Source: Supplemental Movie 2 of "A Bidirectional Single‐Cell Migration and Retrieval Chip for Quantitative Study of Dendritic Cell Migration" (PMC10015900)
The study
The authors build a microfluidic chip that holds single cells in a row of traps between two opposite sets of narrow channels, and use it to film how human dendritic cells behave with different chemoattractants and receptor inhibitors.

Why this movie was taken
It is one of a set testing different chemoattractants. Mature dendritic cells, derived from human blood monocytes, are stained with CellTracker Red (red, marks the cells) and overlaid on transmitted light. V-shaped traps lie along the central cell-loading channel, which is 20 µm high. Collagen-coated migration channels (160 µm long; standard design 5 µm wide, 4 µm high) run from it to open reservoirs: 100 nM CXCL12 at the top, medium only at the bottom. No inhibitor is indicated. Recording starts just after the chemoattractant is added; one frame every 5 min for 12 h, with a printed clock (0 to 720 min). No scale bar.

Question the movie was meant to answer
Do the cells leave the central channel when CXCL12 is on one side only, and if so, in which direction, when and how many?

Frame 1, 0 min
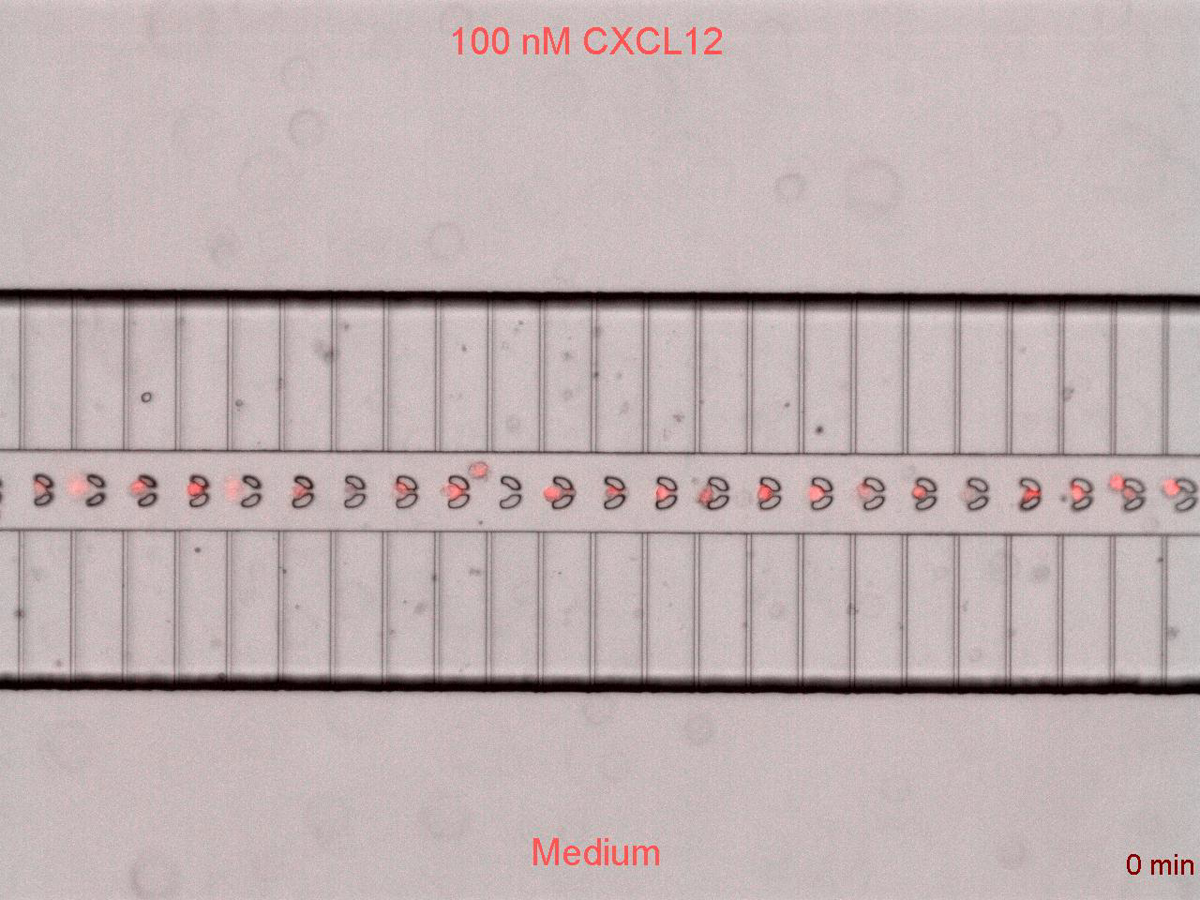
Mature dendritic cells sit in a row, each with a choice of narrow channels toward CXCL12 on one side and plain medium on the other. In the body, mature dendritic cells carry antigen from tissue to lymph nodes, guided mainly by CCR7, but other work shows that CXCR4, the CXCL12 receptor, contributes to leaving skin. CXCR4 signals through Gi proteins to PI3K and Rac-family GTPases, biasing actin assembly toward the higher chemokine concentration while myosin II contracts the rear. Entering a 5 × 4 µm channel also requires the cell to squeeze its nucleus, usually its stiffest part, so the test combines sensing with deformation. A small chemokine should diffuse along 160 µm within minutes, so any longer delay would probably reflect the cells' response.

At time zero the cells are still where loading left them. CellTracker marks compact, mostly rounded cells in or just upstream of most traps; one lies free beside an apparently empty trap, and a few traps hold only faint signal. Blurred cells probably sit higher in the 20 µm deep channel. No labelled cell occupies either set of migration channels or either reservoir, and none shows a clear protrusion toward CXCL12, so later exits can be counted from a clean baseline.

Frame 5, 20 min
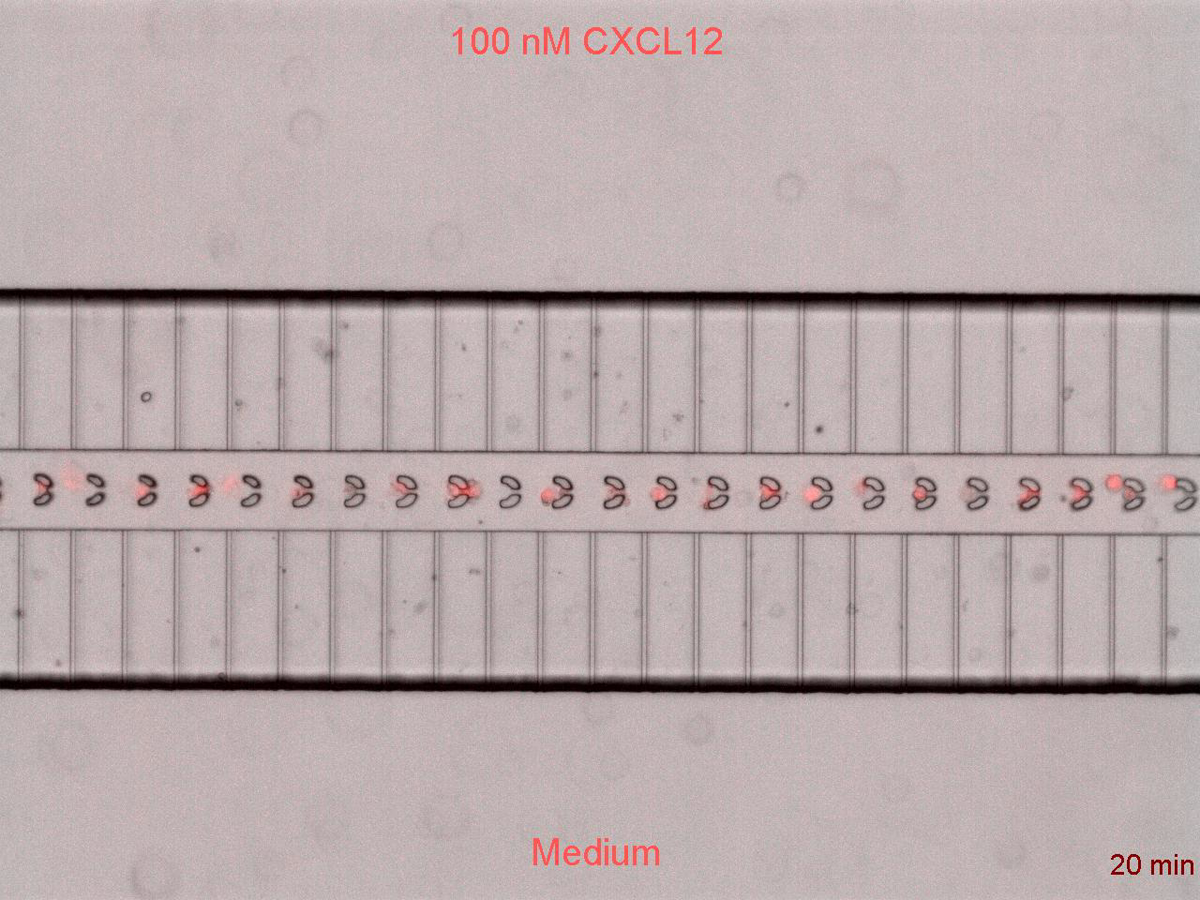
The dendritic cells have begun to move, but none has committed to either exit. The clearest case is the free cell: within 5 min it loses its round outline, then travels roughly 20 µm until, by 15–20 min, it presses against the back of the neighbouring trap and its signal merges with that of the cell held there. Its path runs upstream and away from the CXCL12 side while nearby cells keep their places, so this is probably active crawling rather than residual flow or chemotaxis. Contact with a neighbour, a mature dendritic cell habit in culture, may hold it there, though one pairing cannot show attraction.

Several trapped cells become slightly more irregular, consistent with early spreading and actin-driven probing, but they stay put. Both sets of migration channels remain empty of labelled cells. If CXCL12 has already diffused in, as expected, the cells still need time to adhere, polarise and find an entrance.

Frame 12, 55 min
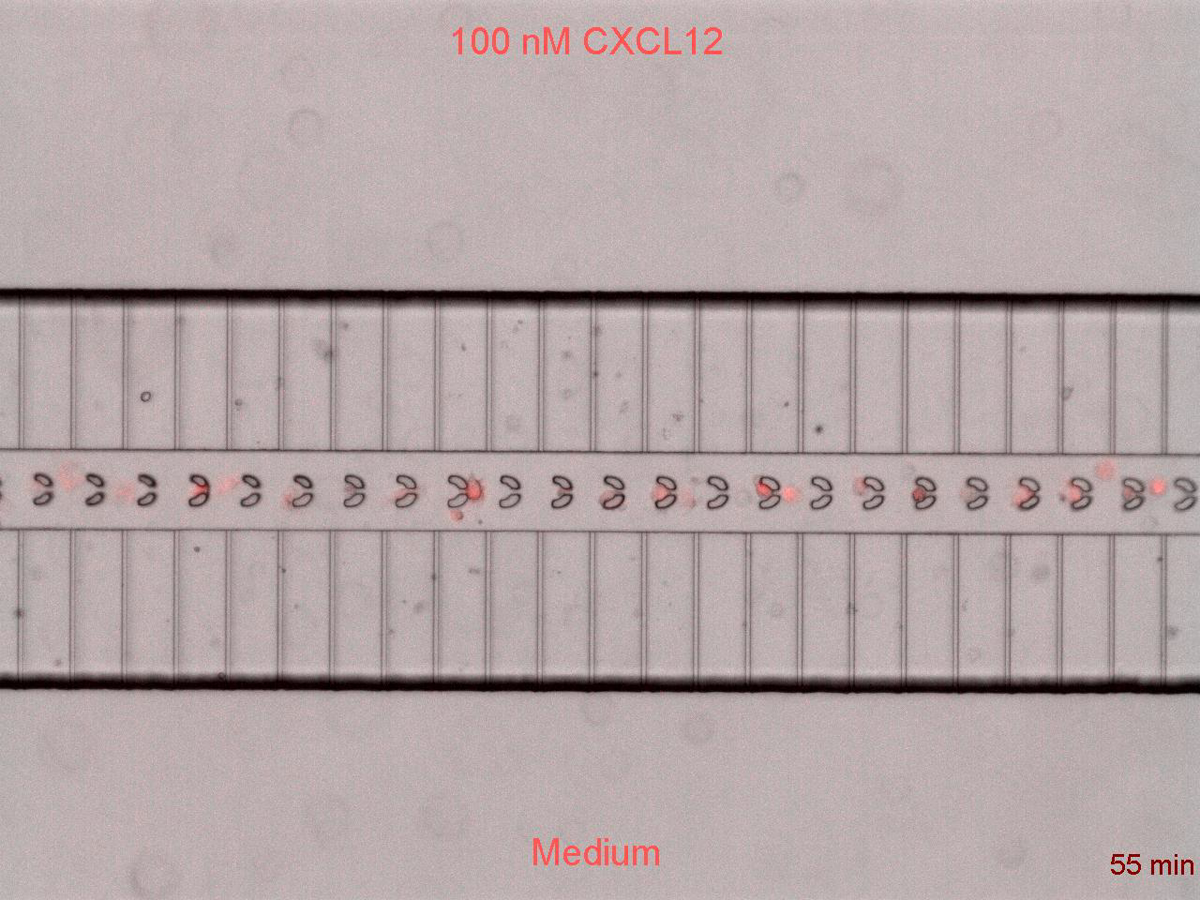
The dendritic cells are now moving out of several traps, but still searching within the central channel rather than leaving it. The free cell near the downstream end drifts upstream and toward the CXCL12-side wall, then stalls short of a channel entrance. Its outline becomes broader and fainter, from spreading or a change of height. This could be a first chemotactic bias, but it is one cell moving only 10–15 µm toward that wall.

At least four other cells shift upstream, roughly 14–27 µm, and the one moving farthest comes to lie close behind a neighbour's trap. Because these shifts share a direction, slow backflow deserves more weight than I gave it earlier. Unequal displacements, different starting times and stationary neighbours still allow crawling, and the closed traps favour upstream escape. Near the paired cells, a small labelled body appears by the medium-side wall; its origin is unclear.

No labelled cell has entered either set of migration channels, so adhesion, polarisation or squeezing into an entrance probably still limits exit.

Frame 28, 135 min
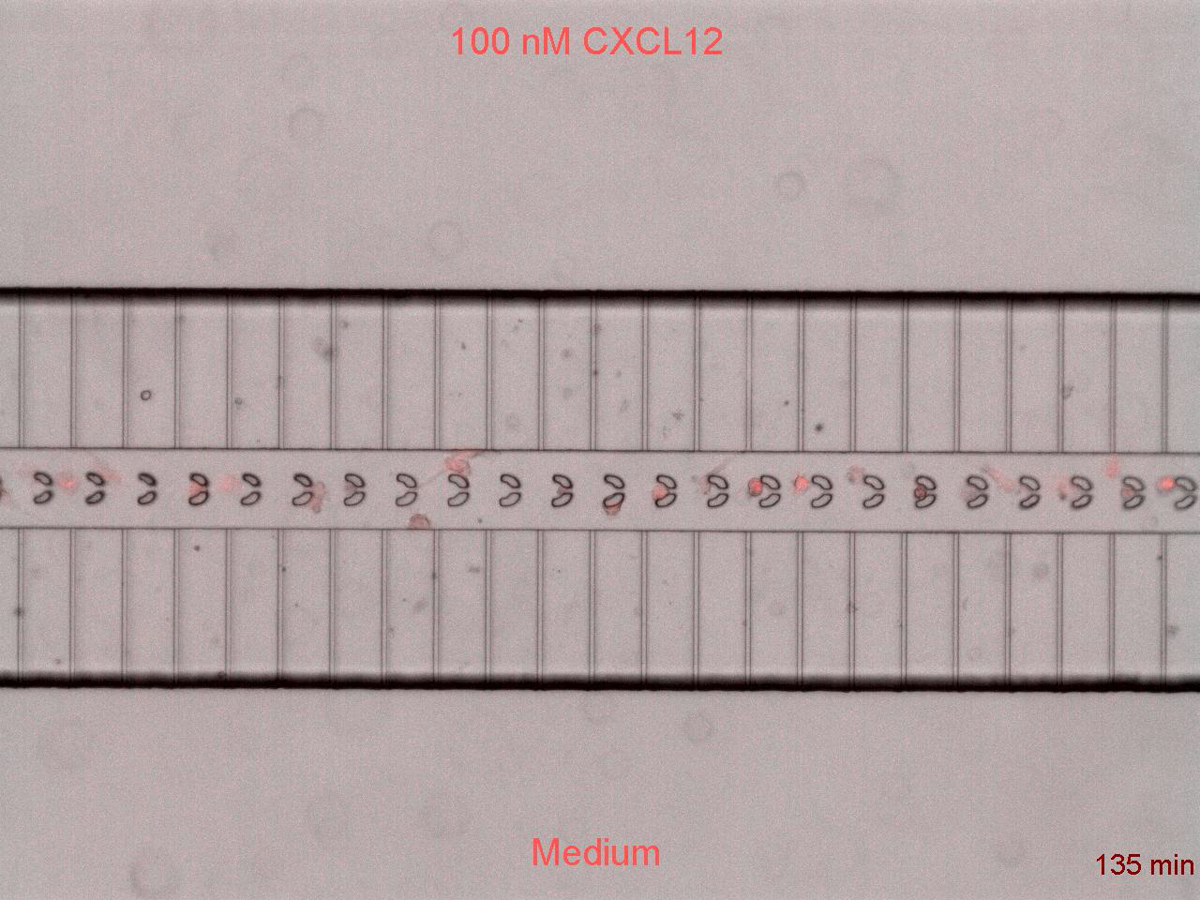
The dendritic cells have become motile and polarised, but they are still exploring rather than leaving. The paired cells separate between about 95 and 120 min: one crawls upstream and crosses to the medium-side wall, covering roughly 60 µm in about 25 min. The other rises to the CXCL12-side wall and by 135 min is elongated, reaching toward an entrance. Their contact was therefore temporary, and their opposite choices do not yet show chemotaxis.

Farther downstream, a faint, spread cell held in its trap sends a thin process to a CXCL12-side entrance from about 90 min. The process thins to a thread by 125–130 min without being given up, and by 135 min cytoplasm begins to follow it out of the trap, so this probing front is unusually persistent, probably actin-driven. Another cell rounds its trap in the downstream direction. Such opposing paths weaken the slow backflow I proposed earlier and favour active crawling.

Both sets of migration channels remain empty of labelled cells. Since some cells now crawl and reach the walls, finding and squeezing into an entrance, or a weak CXCL12 response, probably limits exit more than adhesion does.

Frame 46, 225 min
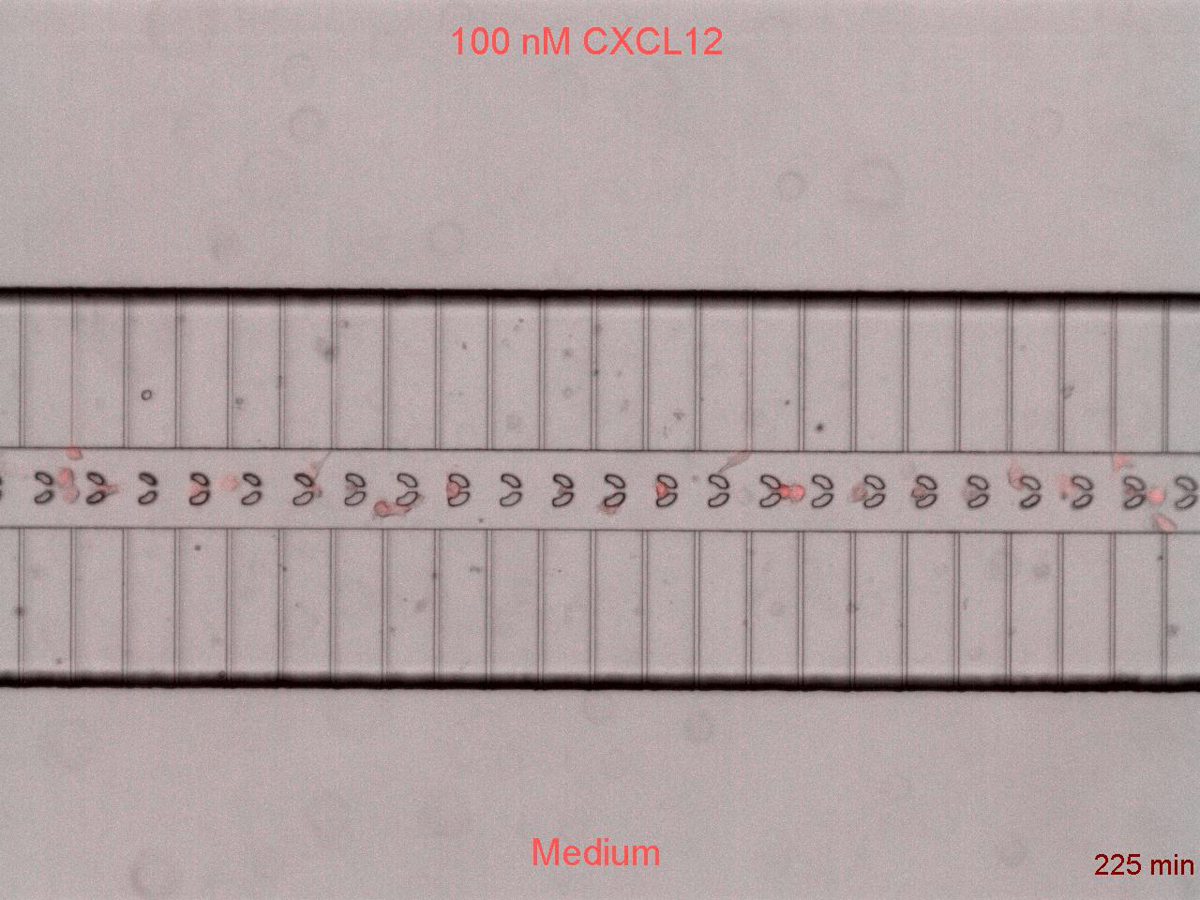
One dendritic cell now shows a sustained bias toward CXCL12. The faint cell with the persistent process moves its body out along it by about 155 min and stays stretched between its trap and a CXCL12-side entrance through 225 min, only its tail still caught on the trap. Most others keep exploring, and their contact with an entrance is reversible. The cell that was reaching toward CXCL12 at 135 min has pulled back to a trap by 150 min, returns near that wall around 195 min, then retreats again. Its former partner and another cell crawl along the medium side; by 225 min two cells touch there behind a trap. Such reversals suggest actin-driven fronts that form and collapse.

At the upstream end, one rounded cell has held at a CXCL12-side entrance since about 190 min, with faint label ahead of it in the channel, so its front is probably inside while its nucleus waits outside. From about 215 min another trapped cell also anchors a thin process at an entrance. One downstream cell lingers beside that wall, while another lies against the medium-side wall.

No labelled cell body is clearly inside either set of channels, so exit still fails at passing an entrance, not at motility.

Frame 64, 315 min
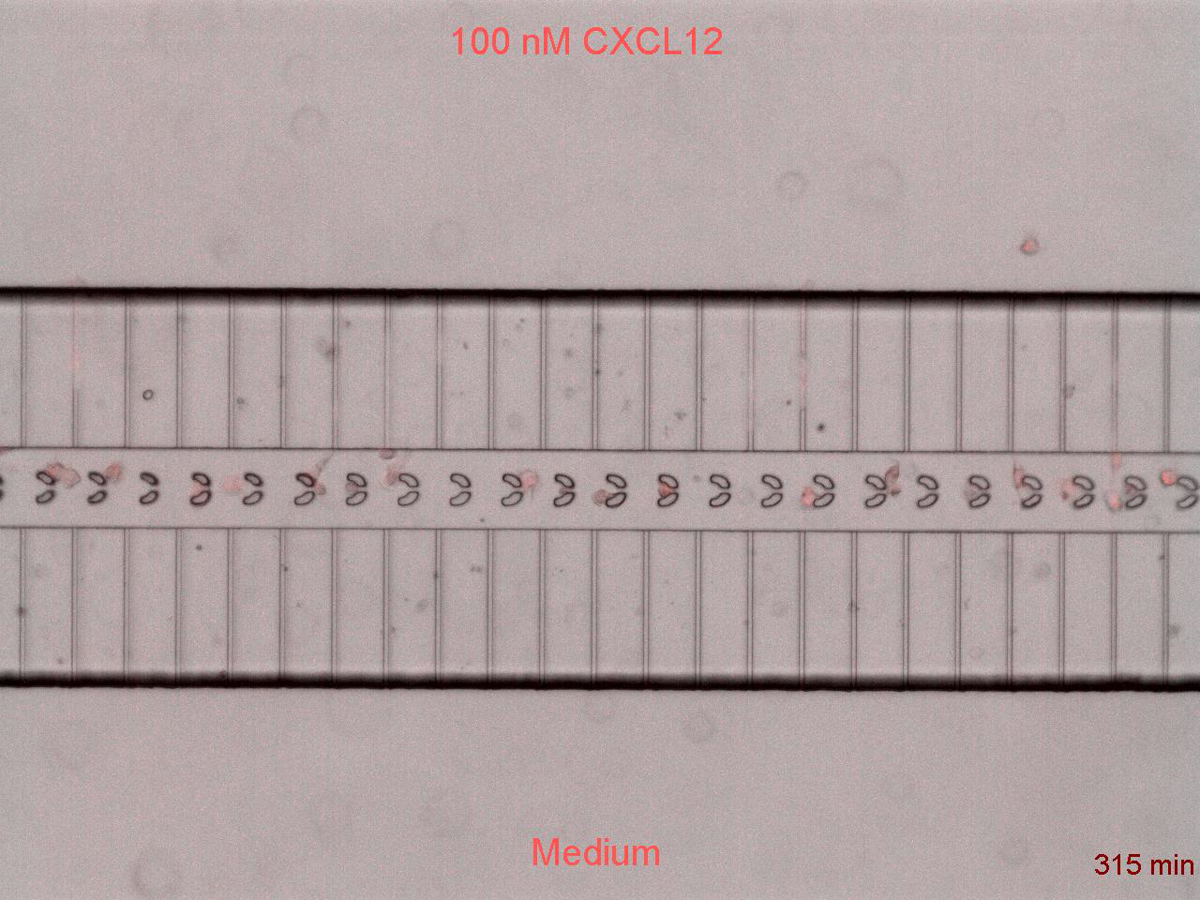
The dendritic cells have begun to commit, and every channel with a convincing labelled streak leads toward CXCL12. The stretched cell lets go of its trap at about 230 min, rounds at its entrance and has sunk in by about 275 min, leaving a faint streak. A brighter midfield neighbour enters the next channel between about 240 and 310 min. The upstream cell that waited at its entrance also passes inside, and by 315 min it is a drawn-out streak in the channel's outer half, with faint signal at the reservoir mouth. The label is dim there because the cells are so thin. In mouse dendritic cells, Arp2/3-driven actin around the nucleus is needed to pass 2 µm constrictions, whereas myosin II mainly affects speed (PMC4796365); something similar may act here.

One cell appears in the CXCL12 reservoir at the field's downstream edge at 250 min, well away from the channel mouths. It crawls in from beyond the filmed row, reaches the mouths by about 305 min, then turns away, so it is not an exit from these channels.

The medium-side channels remain empty although cells still visit that wall, which favours CXCL12-biased exit, though numbers are small.

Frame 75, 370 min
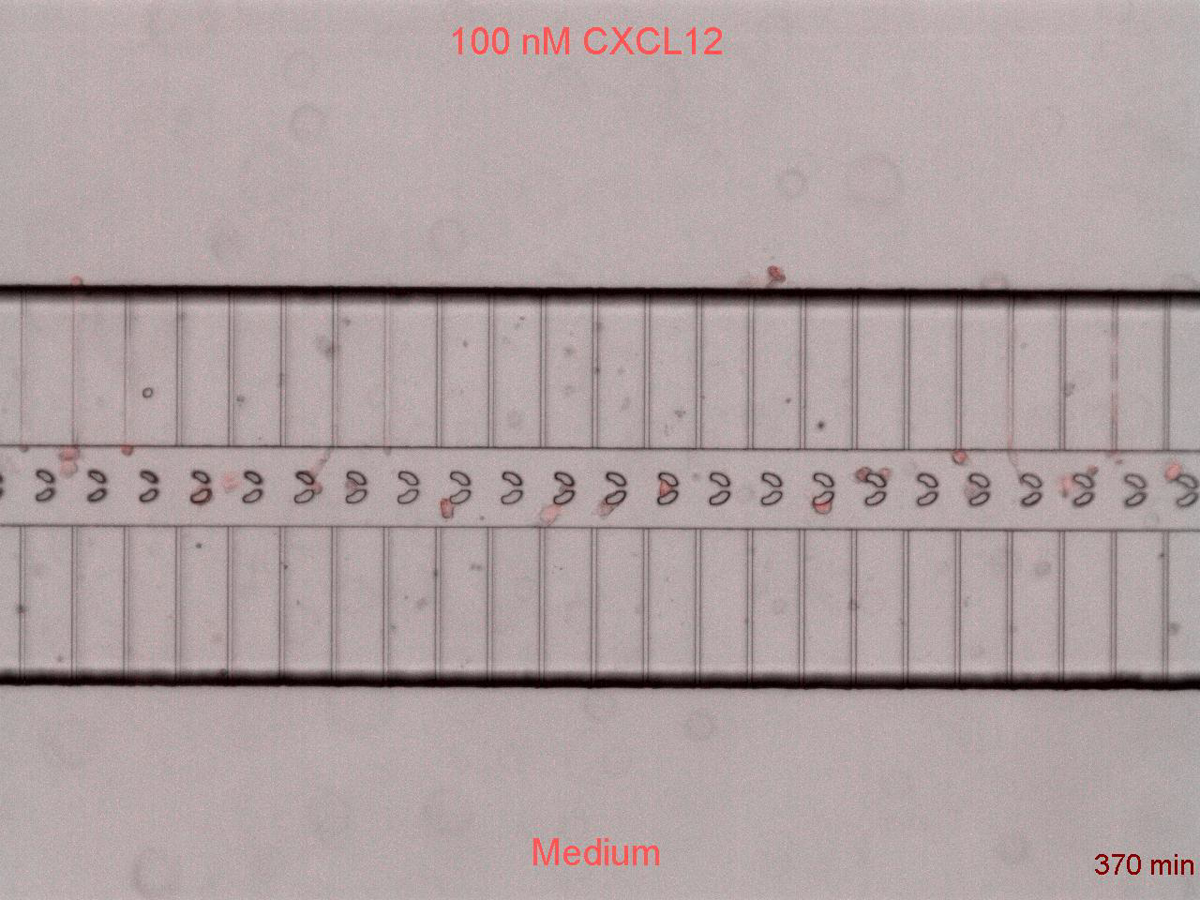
The dendritic cells are now completing exits toward CXCL12. The midfield cell reaches its channel mouth by 325 min, and by 335 min it sits rounded and brighter in the CXCL12 reservoir, its channel empty behind it. The upstream cell emerges at almost the same time, spread over its mouth by 335 min and rounded outside by 345 min. The quick rounding suggests that cortex and nucleus survived the squeeze and relaxed once confinement ended. The faint cell in the neighbouring midfield channel also seems to come out: its streak clears by 345 min and a faint body joins the bright cell from about 365 min. All stay near the mouths; probably the gradient is shallow there and 100 nM saturates CXCR4.

Near the downstream end, one cell threads into its channel from about 340 min, still trailing a thin tail into the central channel at 370 min. Another cell disappears from a neighbouring entrance by about 335 min and leaves a broken streak inside and small remnants outside, so it may be stuck or damaged. A second wanderer crosses into the reservoir at the field's downstream edge at 340 min, so it too comes from beyond the filmed row.

Several cells still explore the medium-side wall, yet those channels stay empty of label, strengthening the case for CXCL12-biased exit.

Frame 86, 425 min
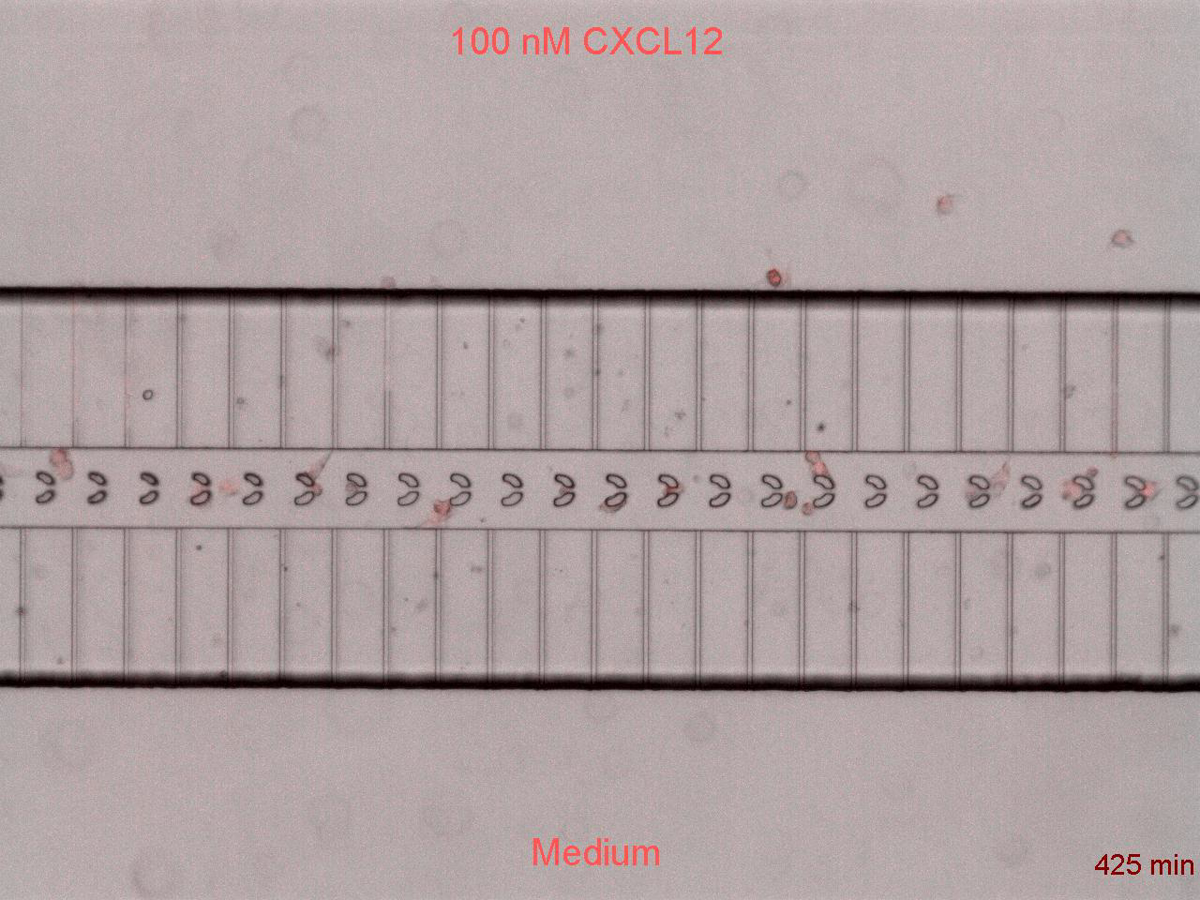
Exits toward CXCL12 continue, but passage through a channel proves reversible even after it is complete. The upstream cell that had rounded outside its mouth by 345 min shrinks there from about 375 min as label refills the outer half of its own channel, so it is crawling back in, away from the CXCL12 reservoir. The downstream cell that was threading its channel also loses ground: label gathers at the entrance by 400 min, and by 425 min the channel is clear and a spread cell lies just inside the central channel, most likely the same cell withdrawing. Such reversals argue against a gradient strong enough to lock polarity.

Meanwhile the upstream cell next along enters its channel from about 385 min, and a midfield cell that had waited at its entrance delivers a faint body to its CXCL12-side mouth. In that reservoir the bright midfield cell stays near the mouths with its faint companion, while the two wanderers keep crawling, one covering roughly 7–9 µm/min with repeated turns, consistent with little usable gradient there.

In the central channel, three cells cluster on the medium side and then separate, one group returning to the CXCL12-side wall. Medium-side channels remain empty.

